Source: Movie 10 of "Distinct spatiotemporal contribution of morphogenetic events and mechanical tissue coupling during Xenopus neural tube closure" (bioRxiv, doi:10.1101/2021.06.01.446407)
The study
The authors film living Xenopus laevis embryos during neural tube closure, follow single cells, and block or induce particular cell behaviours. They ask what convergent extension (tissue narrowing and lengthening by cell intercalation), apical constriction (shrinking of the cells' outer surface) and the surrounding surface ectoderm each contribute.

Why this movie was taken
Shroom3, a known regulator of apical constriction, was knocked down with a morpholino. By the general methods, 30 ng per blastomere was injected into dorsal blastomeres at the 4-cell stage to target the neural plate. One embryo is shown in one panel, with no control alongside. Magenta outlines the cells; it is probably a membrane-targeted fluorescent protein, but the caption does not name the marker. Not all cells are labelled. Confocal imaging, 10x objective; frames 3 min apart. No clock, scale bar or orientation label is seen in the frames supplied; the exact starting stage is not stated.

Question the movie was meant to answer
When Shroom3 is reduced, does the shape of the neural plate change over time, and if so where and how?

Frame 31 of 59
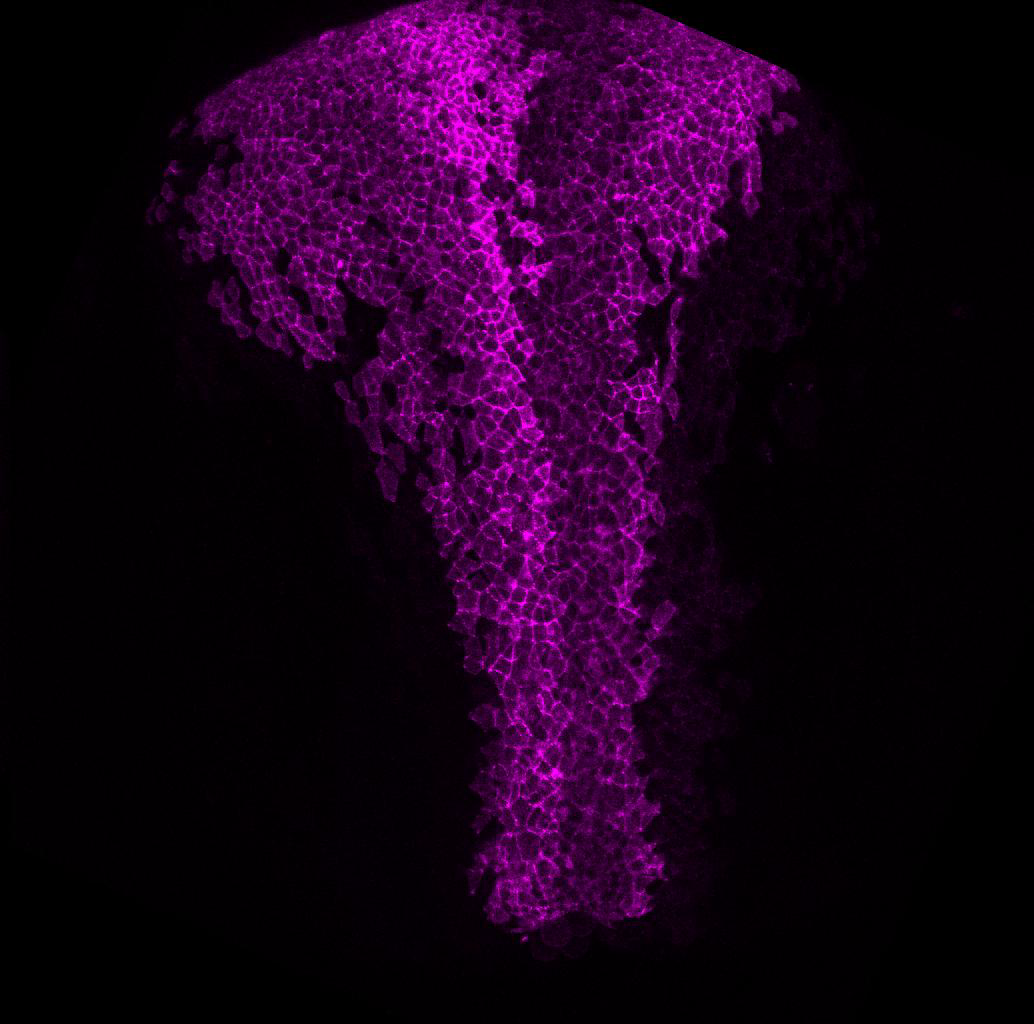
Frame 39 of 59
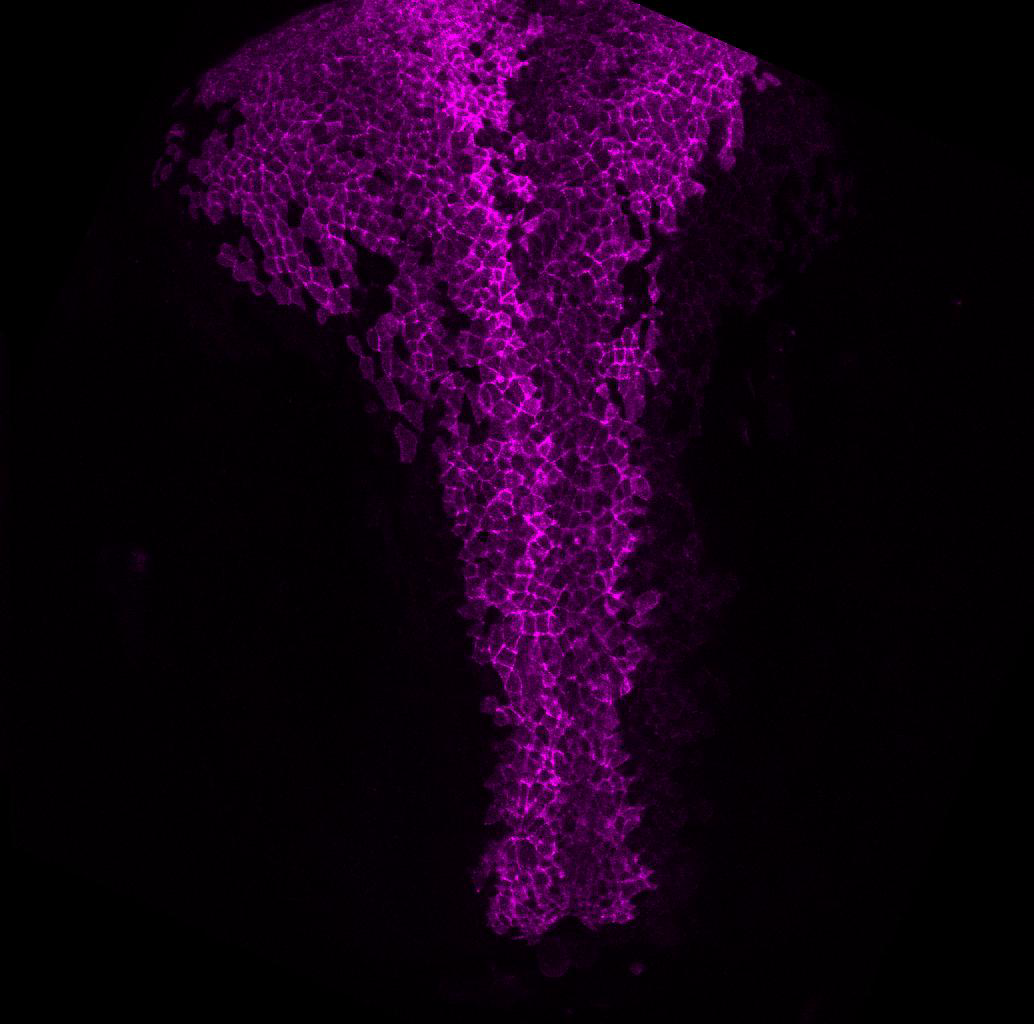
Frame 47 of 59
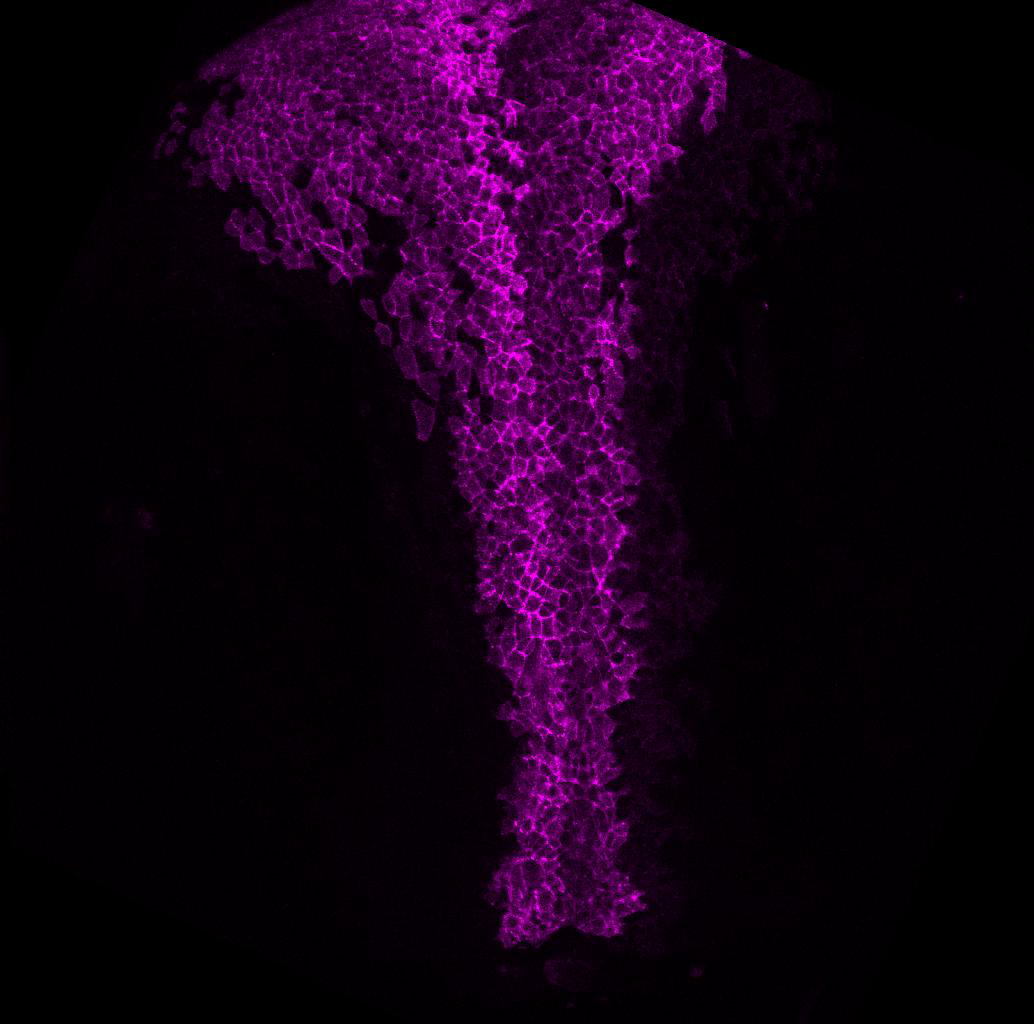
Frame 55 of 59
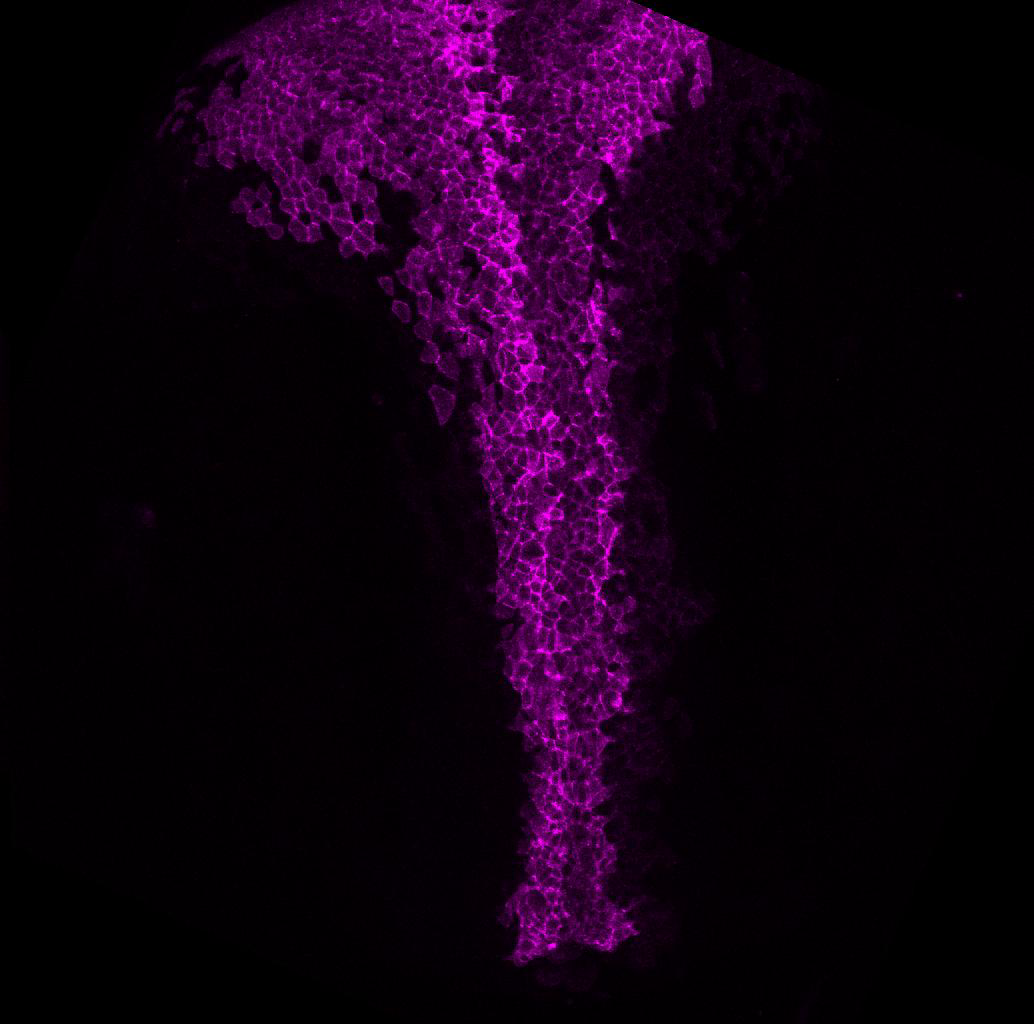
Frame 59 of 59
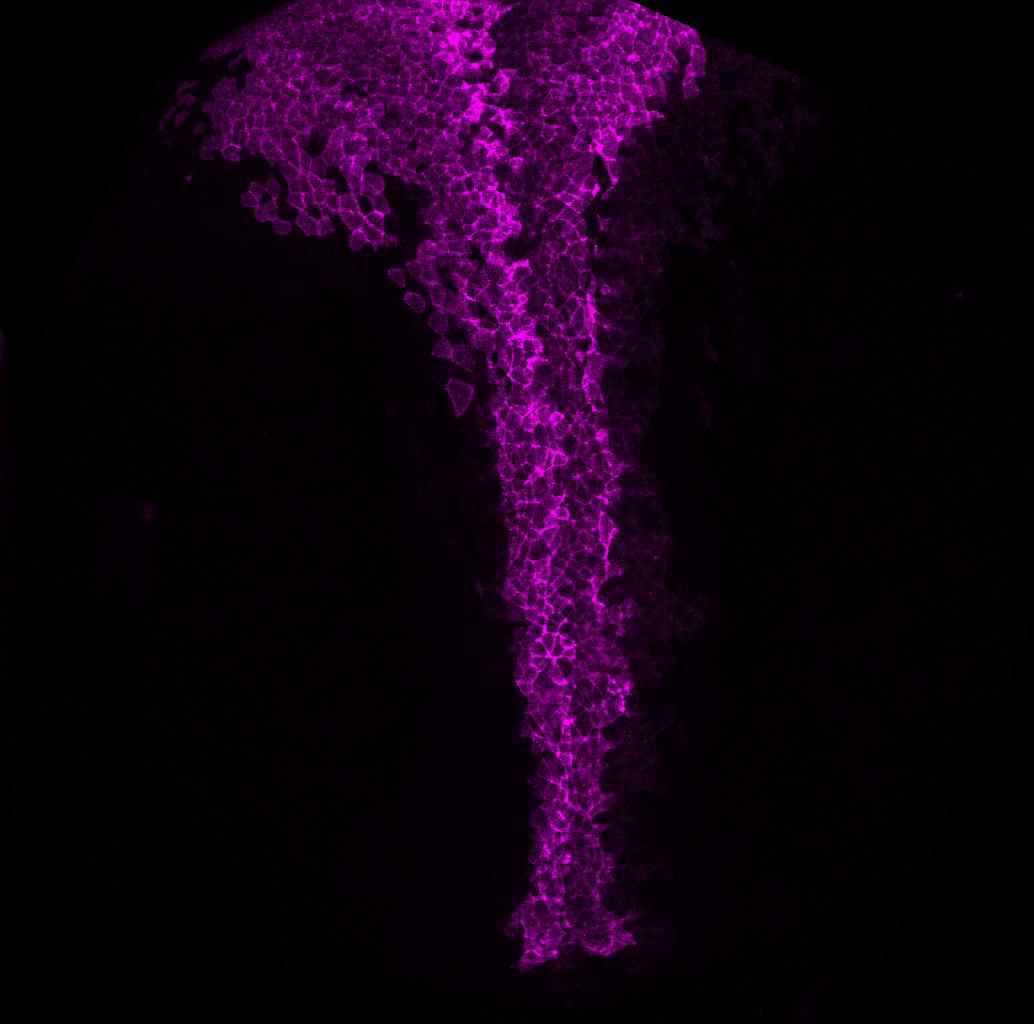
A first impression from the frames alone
Convergence neither accelerates nor stops: a nearly constant fractional rate outlasts the normal closure time. Seen: trunk flanks keep approaching to the last frame. The notes give about 10-17% per 24 min throughout, which compounds to about one third of the starting width. The notes report that normal embryos accelerate and close, and that the authors say exchanges have stopped by then. Inference: the intercalation programme may end because folds meet or the tissue bends or changes tension, and not because a fixed time has elapsed; without closure, it keeps running. Morpholino-induced developmental delay is the main alternative.

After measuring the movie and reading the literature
Unclosed neural plate keeps narrowing by cell swapping
In one frog embryo with reduced Shroom3 the trunk neural plate keeps narrowing by about 2% per frame until the movie ends, while its cells keep swapping neighbours in an oriented way, which the authors already report as prolonged convergent extension.

First, what could not be tested. There is one morphant embryo, with no stage-matched sibling and no embryo held open by another route. Cause, normal end time and developmental delay therefore remain open. A test that the interpretation needs, that oriented exchange stops in controls, came out against it in Movie 8, though weakly.

What is seen: the trunk plate narrows to the last frame. Flow gives about -1.8 to -2.2% per frame in the mid trunk in every 8-frame window, compounding to 0.32 of the starting width; threshold width agrees (0.31). This steadiness holds in one of three bands; two of three speed up mildly. In control Movie 8 the same code finds narrowing rising from 2 to 7% per frame with up to 6% per frame area loss as the tube closes. The morphant lacks that fast phase.

Narrowing alone does not prove intercalation. AP extension halves in the mid trunk while projected area loss grows, so lengthening no longer balances narrowing. Cells followed over four frames nevertheless lose AP contacts and gain ML contacts at a similar net rate in four of four windows (0.053, 0.053, 0.050, 0.051 per pair; 1369 pairs in the last), against -0.004 to 0.021 in rostral plate. A finer-window analysis dipped to 0.032 before rising to 0.060. I infer that oriented exchange persists, with some tilting, area loss or residual constriction added. Its share is unresolved because flow and segmentation disagree on area.

The clock is a second limit. Movie 13, labelled as starting at 165 min, begins at frame 45 here, or 132 min at 3 min per frame, although the 0 min panel resembles frame 1 or 2. Frames 39-44 precede the authors' closure mark, and constancy per minute is less sure than constancy per frame.

The stopping rule, that fold contact, bending or tension ends CE, is untested. The authors show exchanges ending before constriction at higher resolution (Fig. 4E-G). In Movie 8 I find exchange and AP extension continuing during constriction, but with under half of cells matched. Either CE is truly prolonged, or it never stops and is unmasked.

The paper reports the main finding directly: text, Suppl. Fig. 2 and Movie 13 say that CE continues past control closure when constriction is absent, as compensation. The published version, the nearest paper opened, repeats it and says closure rate is quantified. New here are only the strain split, the late exchange rate in one embryo and the time-label mismatch. I score it low.

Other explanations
1. Developmental delay from the morpholino: not excluded, no stage marker or sibling. Early ML rates per frame resemble the control (-1.8 vs about -2.0), but starting stages are unmatched. About 20% as main cause. 
2. Late narrowing mainly from tilting or apical area loss: partly true by flow (late AP extension is about 35-45% of ML narrowing). Persistent net exchange argues against it as sole cause. About 20%. 
3. Nothing is prolonged because exchange does not stop in controls either: Movie 8 net exchange and AP extension (+0.7 to +1.7 %/frame) stay positive during constriction. Weak: matched cells fall to 49% and 31%, only 156 pairs in the last window, foreshortened cells; it conflicts with the authors' higher-resolution Fig. 4E-G. About 25%; can coexist with the best explanation. 
4. Time-base mismatch of about 33 min: weakens 'past closure time' and per-minute constancy, not continued narrowing. 
5. Bleaching or drift: affects threshold widths; flow strain agrees without depending on one intensity edge. Rejected as the cause.

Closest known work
PMC9340557 (opened by passages), the published version: nearest. Same embryo type, same finding, same interpretation (CE temporally extended, compensating for lost constriction), with NTC rate quantified in Fig. S6B. It also cites Drosophila work in which induced apical constriction inhibits intercalation, close to the stopping-rule idea. Left as new: only the flow strain split, the steady late net exchange in one embryo, and the mismatch between frame count and time labels. 
PMC9010020 (opened by passages): X. tropicalis shroom3 crispants keep posterior polarised junction behaviour with a subtle polarity loss; no test past closure in the passages read. My lower net in the morphant (0.05) than control (0.09) agrees in direction, one embryo each, different labelling. 
PMC4365487 (not opened, abstract only): Shroom3 and PCP in mouse.

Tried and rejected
Fixed-threshold widths: biased by bleaching, cross-check only. First template match of Movie 13 gave no unique peak (best 0.34); refined match worked, except Movie 13 frame 20, which has no counterpart because the main movie ends at its frame 15. Watershed area and elongation: inconsistent with flow-patch area, no conclusion drawn. Search for a dropped-frame jump to explain the clock: none seen. Matching figure panels to frames by landmark is by eye and approximate.

